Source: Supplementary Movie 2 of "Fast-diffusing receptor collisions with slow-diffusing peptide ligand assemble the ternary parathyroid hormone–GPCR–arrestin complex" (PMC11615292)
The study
The authors track single fluorescent molecules of the PTH type 1 receptor (PTH1R, a GPCR), its peptide ligand PTH and β-arrestin2 at the plasma membrane of live cells by TIRF microscopy, to learn how they come together.

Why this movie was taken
It is an example of two-colour single-molecule coincidence detection in a cell (HEK293, by the methods) expressing PTH1R at low density and given PTH-TMR (10 nM in the methods). Gray: PTH1R, tagged with mNeonGreen in these experiments. Red: PTH labelled with TMR. Only one receptor's trajectory is drawn: cyan where it is classed as unbound, yellow where it is within 80 nm of a ligand. Magenta circles are not explained; they probably mark detected receptor spots. The overlaid text reads "PTHR-PTH". Single panel, a small magnified region; camera pixels are 85 nm in the methods. Channels were alternated with 25 ms exposures; no clock or scale bar is visible in the frames supplied.

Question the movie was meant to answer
How does a single receptor move when it is away from a ligand molecule and when it coincides with one?

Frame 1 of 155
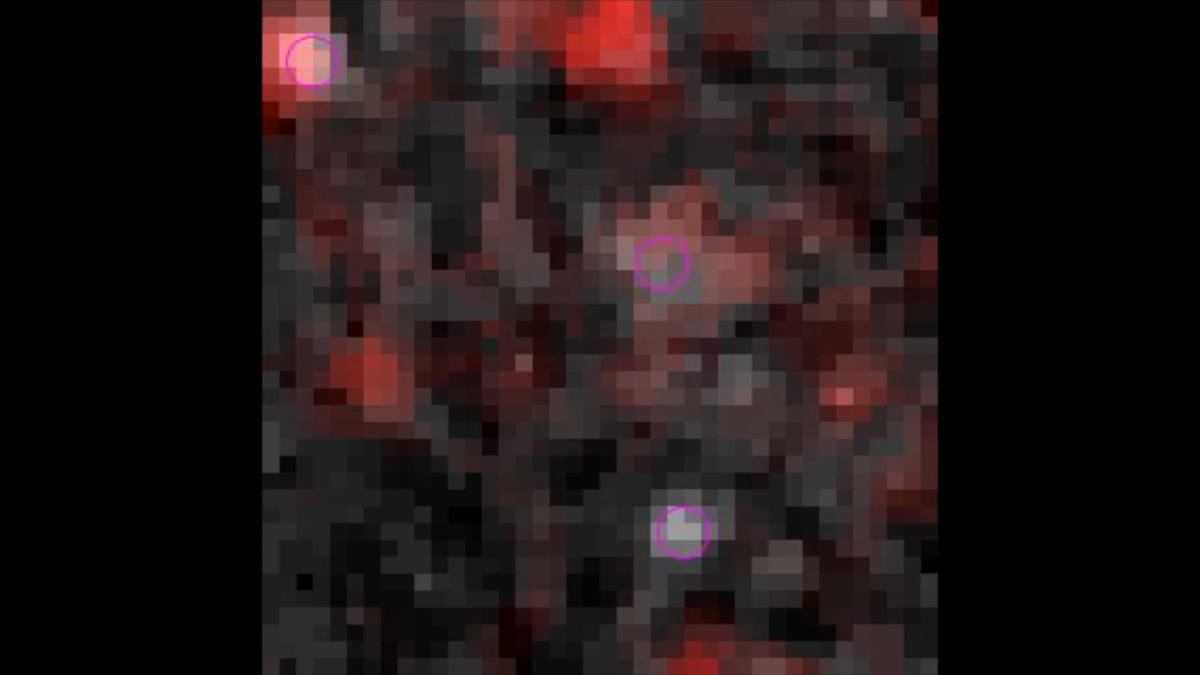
The plasma membrane of this probably HEK293 cell holds sparse PTH1R, a class B GPCR that drifts laterally in the bilayer while sampling for its peptide hormone. From other work, PTH docks its C-terminal part on the receptor's extracellular domain, then inserts its N-terminus into the transmembrane core; the activated receptor couples mainly to Gs, raising cAMP, and can recruit β-arrestin and internalise. The movie will probe whether a receptor's mobility differs when ligand lies within 80 nm, a distance compatible with binding but not proof of it.

At this moment the receptors appear to be in mixed states. Three probable receptor detections are circled in a patch roughly 3.4 µm wide, taking 85 nm per pixel. One receptor is a compact spot with almost no PTH-TMR over it, so it is apparently ligand-free. Another overlaps a strong PTH signal and is a candidate complex. The third is faint amid diffuse PTH signal, and its occupancy cannot be judged. Several PTH spots have no circled receptor; these peptides may sit on bleached, undetected or untagged receptors, or be adsorbed nonspecifically to membrane or glass. No trajectory is drawn yet, so the frame says nothing about movement.

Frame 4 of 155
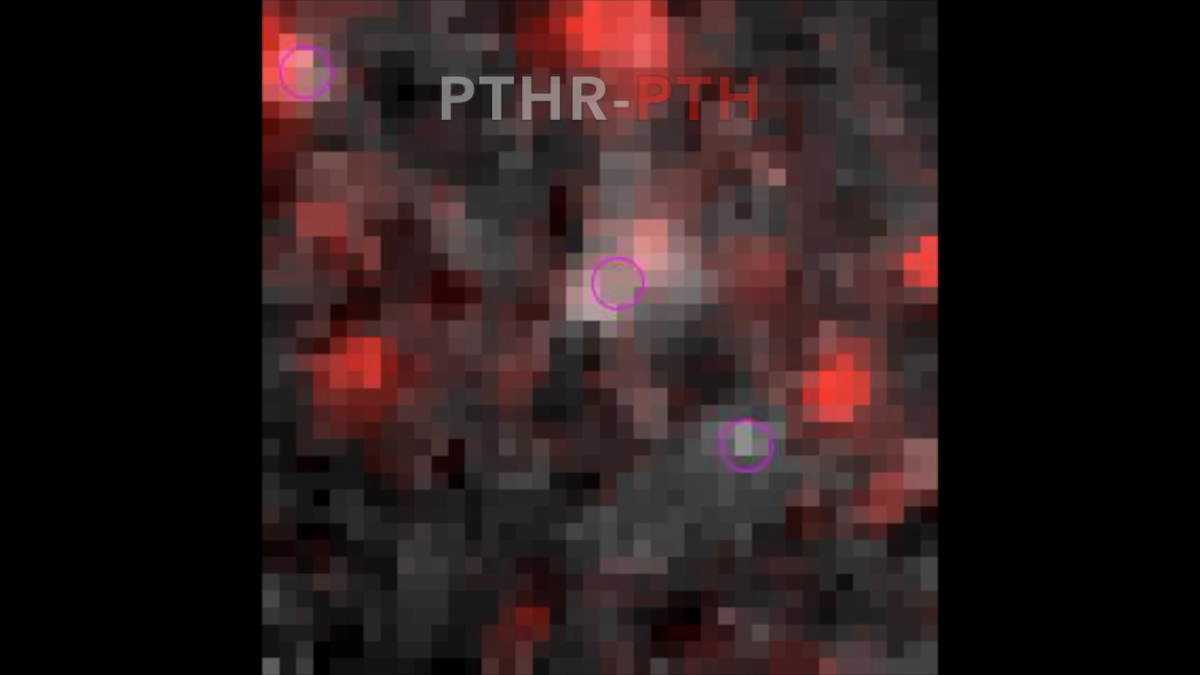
The receptors in this patch already differ in mobility, as expected if some diffuse freely in the bilayer while others are held back. The first three frames repeat one camera image, so everything here is a single step. The apparently ligand-free receptor seems to have moved about 0.5 µm and still carries little PTH. If the exposures are consecutive, roughly 50 ms apart, that is fast diffusion, but the new spot could instead be the faint, uncircled receptor that lay nearer, so its identity is uncertain.

The candidate PTH-bound receptor shifted by less than a camera pixel and kept PTH beside it, which fits a slowed complex, though one step cannot show that binding caused it. The faint central receptor moved about 0.25 µm and now overlaps stronger PTH signal; its broad spot could be motion blur or two molecules. Several receptor-less PTH spots stayed nearly in place, consistent with adsorbed peptide or peptide on unseen, confined receptors.

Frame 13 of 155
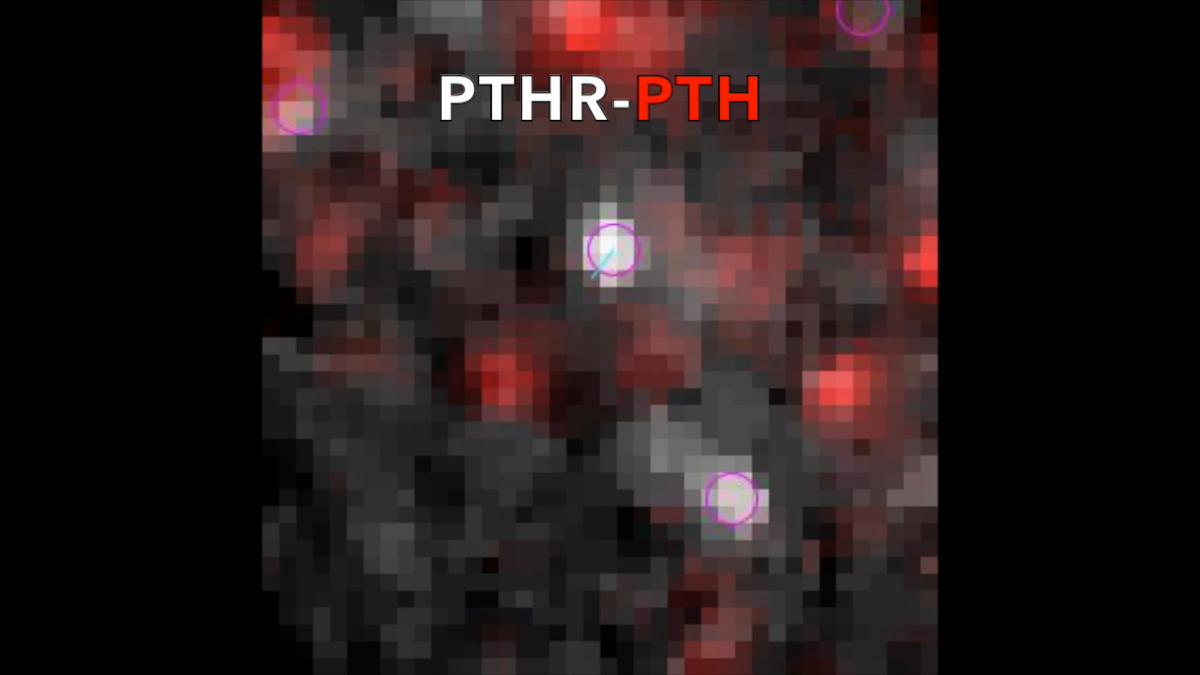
The tracked PTH1R enters its first scored stretch as an unoccupied receptor wandering in the bilayer. Its cyan track covers a single step of about 0.18 µm, unremarkable for a freely diffusing GPCR but too little to give a diffusion coefficient. The broad central signal resolved into a compact receptor and a fainter detection beside it. This favours two molecules over motion blur, although their identities through the crowding are uncertain. The tracked receptor has only weak PTH signal around it, which fits the unbound call.

A PTH-TMR spot lit up where there had been little signal, roughly 0.6–0.8 µm from the tracked receptor, and held its place for three images with no receptor detected on it. Peptide landing from solution or a dye recovering from a dark state would both look like this.

The left-hand candidate complex now looks less convincing: it jumped about 0.25 µm, paused, then shifted again, while the strong PTH signal stayed put, so that overlap may have been chance proximity. A receptor detection also coincided with another stationary PTH spot for just one camera image, showing how briefly proximity can arise without demonstrable binding; that peptide persisted unaccompanied.

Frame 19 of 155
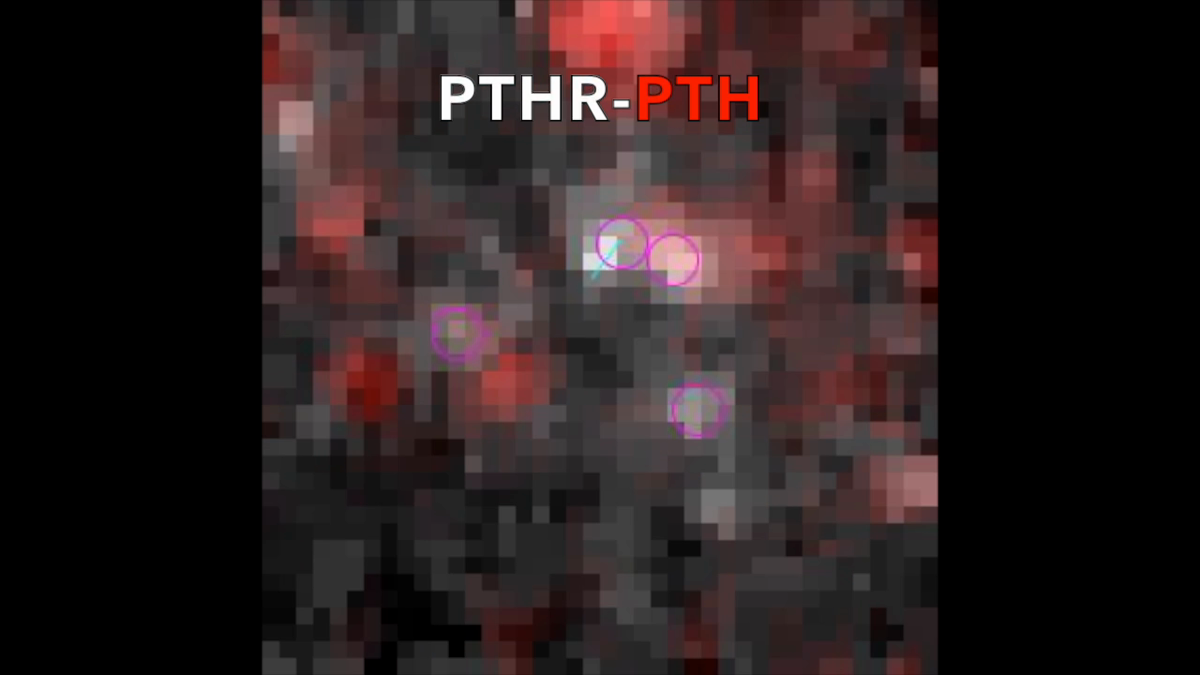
The tracked PTH1R is lingering rather than roaming: after its first 0.18 µm step, it shifted less than a camera pixel across each of the next two images. Its track remains cyan, so receptors scored as unbound can also be briefly slow, through transient confinement by the cortex or simply a run of small random steps. Its spot is now merging with a neighbour, which makes the position less certain.

That second receptor signal emerged beside it and now has its own detection about 0.27 µm away, overlapping PTH-TMR. It is a new candidate complex, but the two receptors are too far apart to suggest a dimer, and one image cannot establish binding.

Elsewhere, a stationary PTH spot nearly vanished over two images, through unbinding, bleaching or leaving the evanescent field. A lower receptor hardly moved, then dimmed and lost its detection, probably as mNeonGreen blinked or bleached, so its disappearance is not evidence of internalisation.

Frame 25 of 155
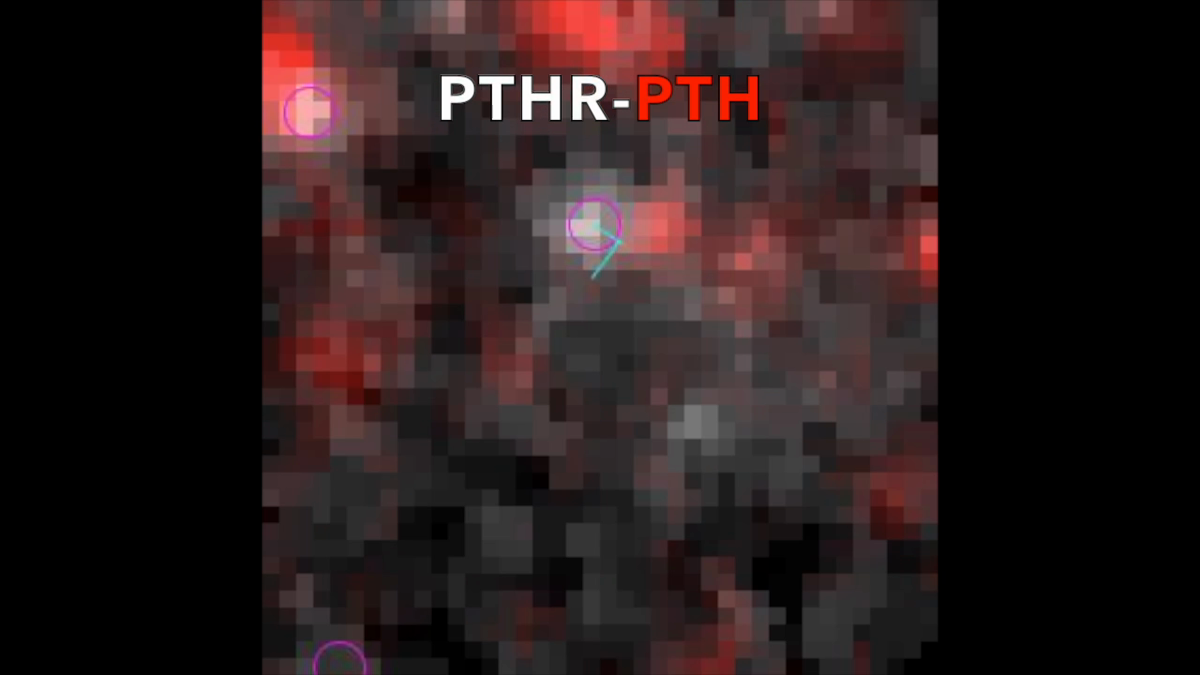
The tracked PTH1R is still exploring the bilayer unoccupied. It stepped about 0.15 µm, then barely moved in the next image, so its short path turns back on itself and stays within roughly a quarter-micron, as local confinement or chance could produce. A compact PTH-TMR spot now lies about 0.3 µm away, well beyond the 80 nm criterion, and the track stays cyan: the peptide is near, but not apparently bound.

The neighbouring candidate complex has weakened. That receptor shifted only about 0.05 µm while its PTH overlap largely disappeared, leaving ligand signal off to one side, so it was slow even without visible ligand. TMR blinking or brief dissociation remain possible. It and two other nearly stationary receptors then lost detection in the same image, probably through mNeonGreen blinking or dimming below threshold.

Near the upper-left edge, PTH brightened first, and one image later a receptor was detected overlapping it. This is a new candidate encounter, though a single coincidence does not show binding.

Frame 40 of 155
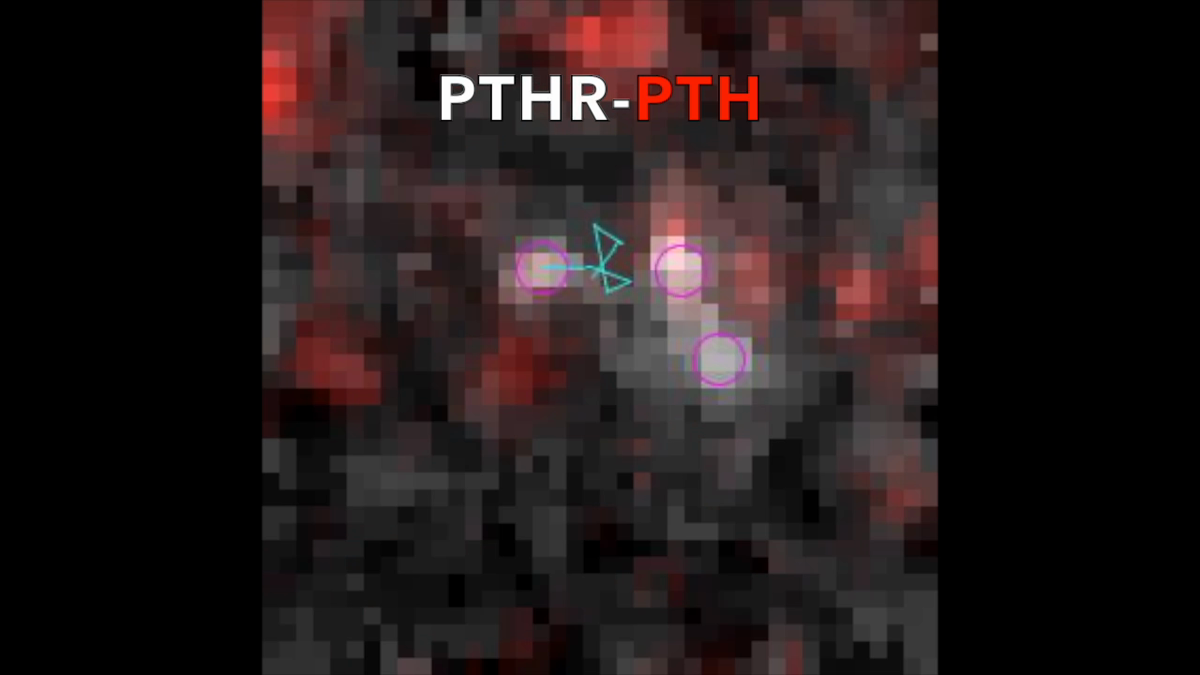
The tracked PTH1R keeps diffusing laterally without apparent ligand. It stepped about 0.35 µm in one image, returned in shorter moves of 0.12 and 0.2 µm, nearly paused, then moved 0.18 µm away from the crowded area. That wider excursion weakens my earlier hint of quarter-micron confinement; uneven random steps suffice. PTH-TMR lingered a few hundred nanometres away and the track stayed cyan, showing that shared membrane territory need not produce a scored encounter. A nearby receptor was detected briefly, vanished, then reappeared bright beside that PTH, so an identity swap is possible.

The upper-left candidate complex gained some support: receptor and PTH overlapped for three successive images with steps near one camera pixel, as a slowed complex could. The receptor detection then vanished while PTH dimmed but persisted, so dissociation, mNeonGreen blinking or movement beyond the cropped edge are all possible. Another receptor with little PTH took steps of about 0.11 and 0.23 µm before losing detection for an image. Two PTH spots stayed put without detected receptors.

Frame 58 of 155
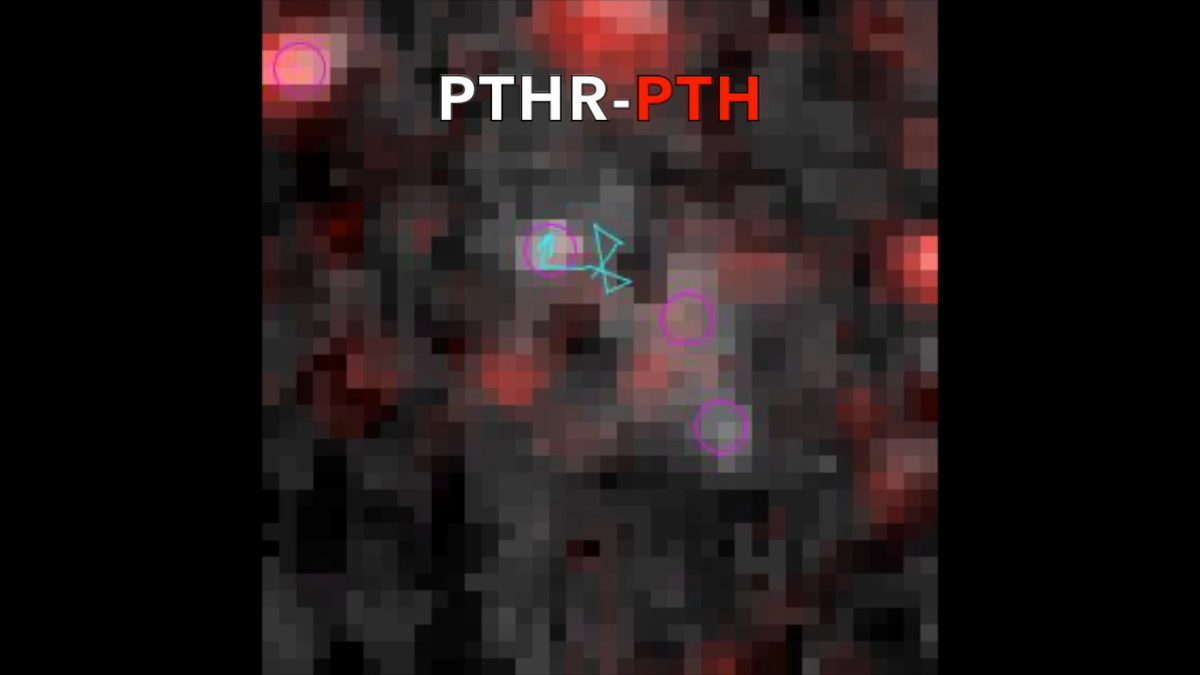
The tracked PTH1R has settled into a small patch of membrane while still apparently ligand-free. After its earlier 0.35 µm excursion, it made six steps of 0.15 µm or less, reversing direction repeatedly within about 0.2 µm, and its track stayed cyan. Temporary trapping by a cortical-actin corral or scaffold protein is plausible, so slow motion alone cannot identify a bound receptor; a short random run could also look like this.

The neighbouring central receptor crept by 0.06 µm or less per image while overlapping PTH-TMR. Its steps lengthened to about 0.11 and later 0.16 µm as the overlap faded, as release might allow. The more mobile receptor below met PTH for about two images, then apparently jumped 0.3 µm, leaving PTH behind, so that meeting may have been brief or accidental.

At the upper left, receptor and PTH reappeared together. In the last step the receptor was detected about 0.14 µm farther inward, while PTH stayed against the cropped edge without clearly following. Overlap persists, but this does not show the pair moving as one complex.

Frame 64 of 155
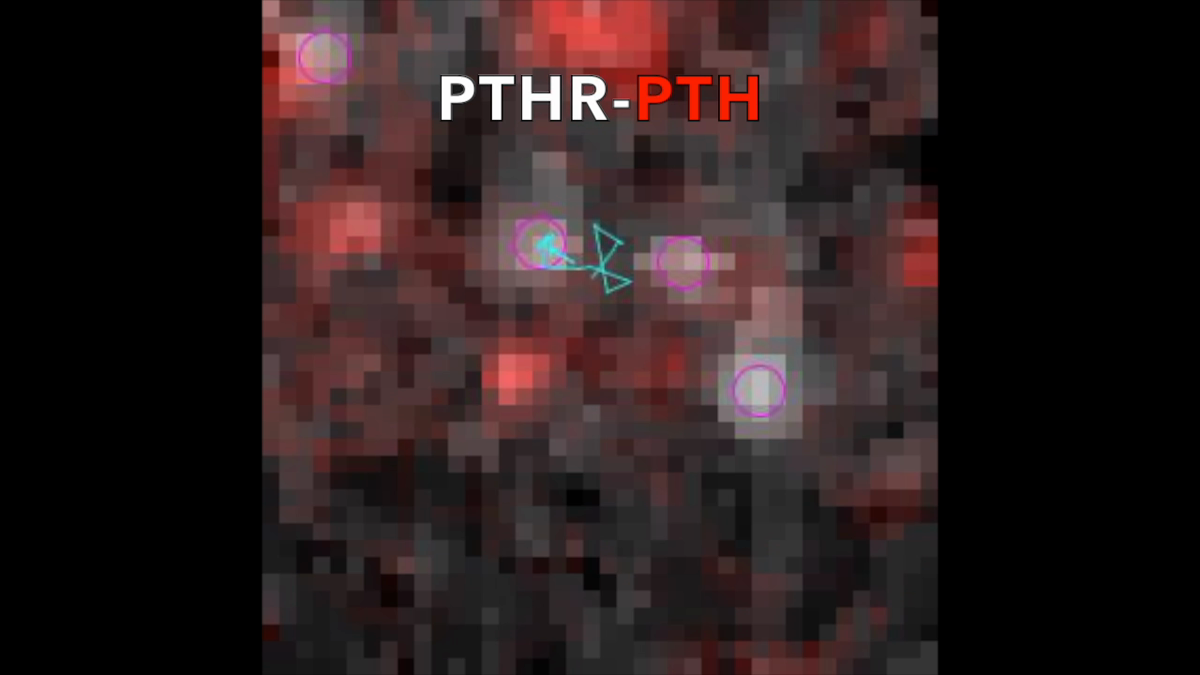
The tracked PTH1R remains unoccupied and local. It stepped out about 0.15 µm, then back about 0.19 µm, ending only about 0.06 µm from where it began, so temporary confinement remains plausible, although two reversing steps are weak evidence. Its mNeonGreen signal rose sharply and then fell. With no compact PTH-TMR spot over it and the track still cyan, this looks like fluorescence fluctuation or a change in height within the evanescent field, not ligand arrival.

The upper-left candidate complex has lost support. The receptor moved about 0.11 µm inward while PTH stayed toward the cropped edge, then the receptor barely moved as PTH dimmed. Release is possible, as is chance overlap of a moving receptor with fixed peptide.

The central receptor dropped below detection, then probably reappeared about 0.28 µm from its previous position. Its lower neighbour stepped about 0.23 µm, then only about 0.04 µm with little PTH, another slow interval that need not reflect binding.

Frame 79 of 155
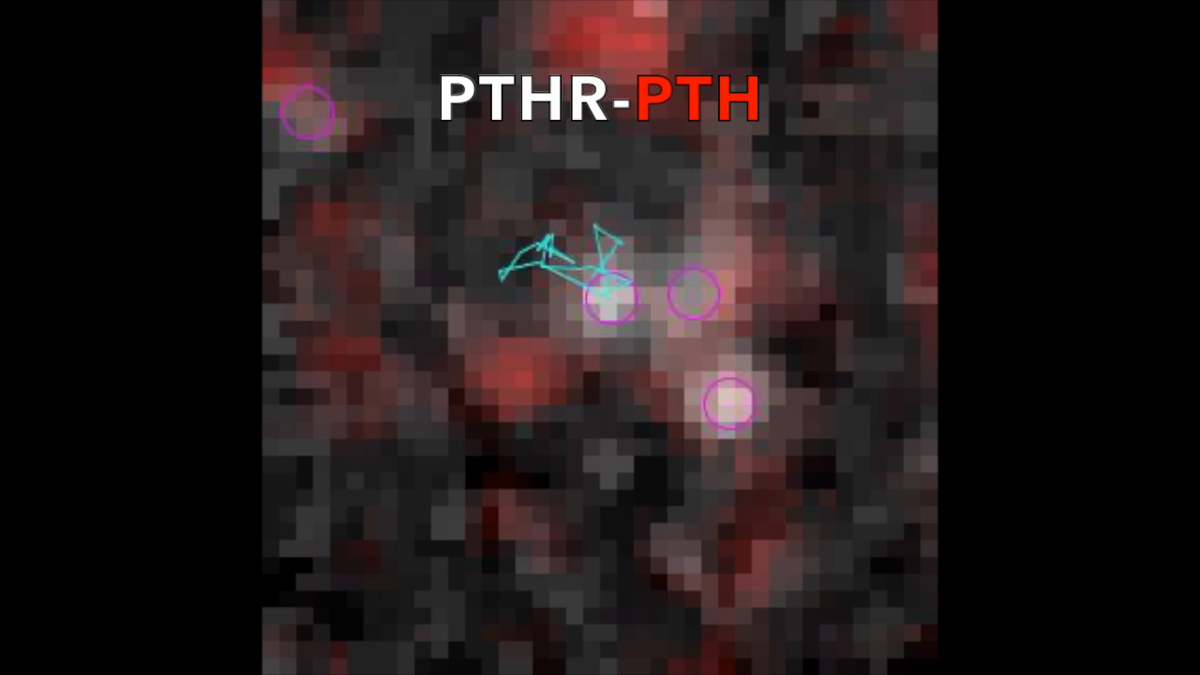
The tracked PTH1R has left its small patch, still apparently ligand-free. It drifted by about 0.10 and 0.17 µm, nearly paused, came back about 0.19 µm, then leapt about 0.4 µm toward where its track began. If that was one molecule, it escaped a temporary trap or simply made a large random step; the nearby central receptor makes an identity swap possible. A PTH-TMR spot stayed in place, no closer than about 0.45 µm, so the track remained cyan, as the 80 nm rule requires. That spot faded to about half for one image and recovered with no receptor on it, so dye flicker alone can mimic loss and return of ligand.

The upper-left receptor jumped about 0.2 µm onto PTH at the cropped edge, barely moved while overlapping it for two images, then jumped about 0.25 µm away, leaving PTH behind. Brief capture and release would look like this, but so would chance overlap with fixed peptide.

The lower receptor took steps of only about 0.06–0.08 µm with little PTH until the latest image, when PTH signal overlapped it. Its slowness therefore preceded visible ligand, which could reflect scaffold or cortical tethering.

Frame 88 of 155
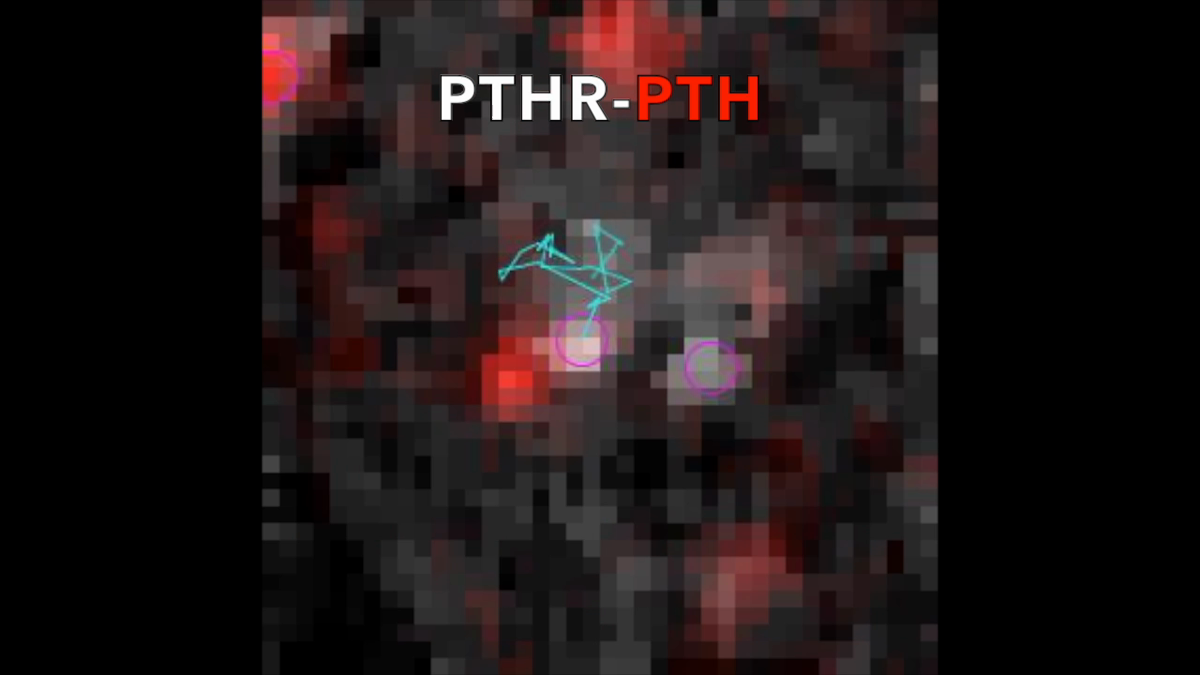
The tracked PTH1R is wandering toward ligand but has not met it. It moved about 0.13 µm, came back about 0.07 µm, then stepped about 0.23 µm, narrowing its distance from the compact PTH-TMR spot from about 0.6 to 0.4 µm. Their blurred edges now touch, but their centres remain well beyond 80 nm and the track stays cyan. The approach is probably random diffusion; nothing suggests attraction. The peptide spot has hardly moved, so it is probably adsorbed or on a confined, undetected receptor.

The upper-left receptor first shifted about 0.12 µm, then returned about 0.25 µm to PTH at the cropped edge. It moved another 0.16 µm while overlapping this stationary, brightening signal, so revisiting has not yet produced clear immobilisation.

The lower receptor loosened from its slow state: its steps lengthened to about 0.17, 0.17 and 0.10 µm as PTH overlap faded, weakly returned, then faded. Temporary tethering, rather than stable ligand occupancy, could explain its earlier slowness.

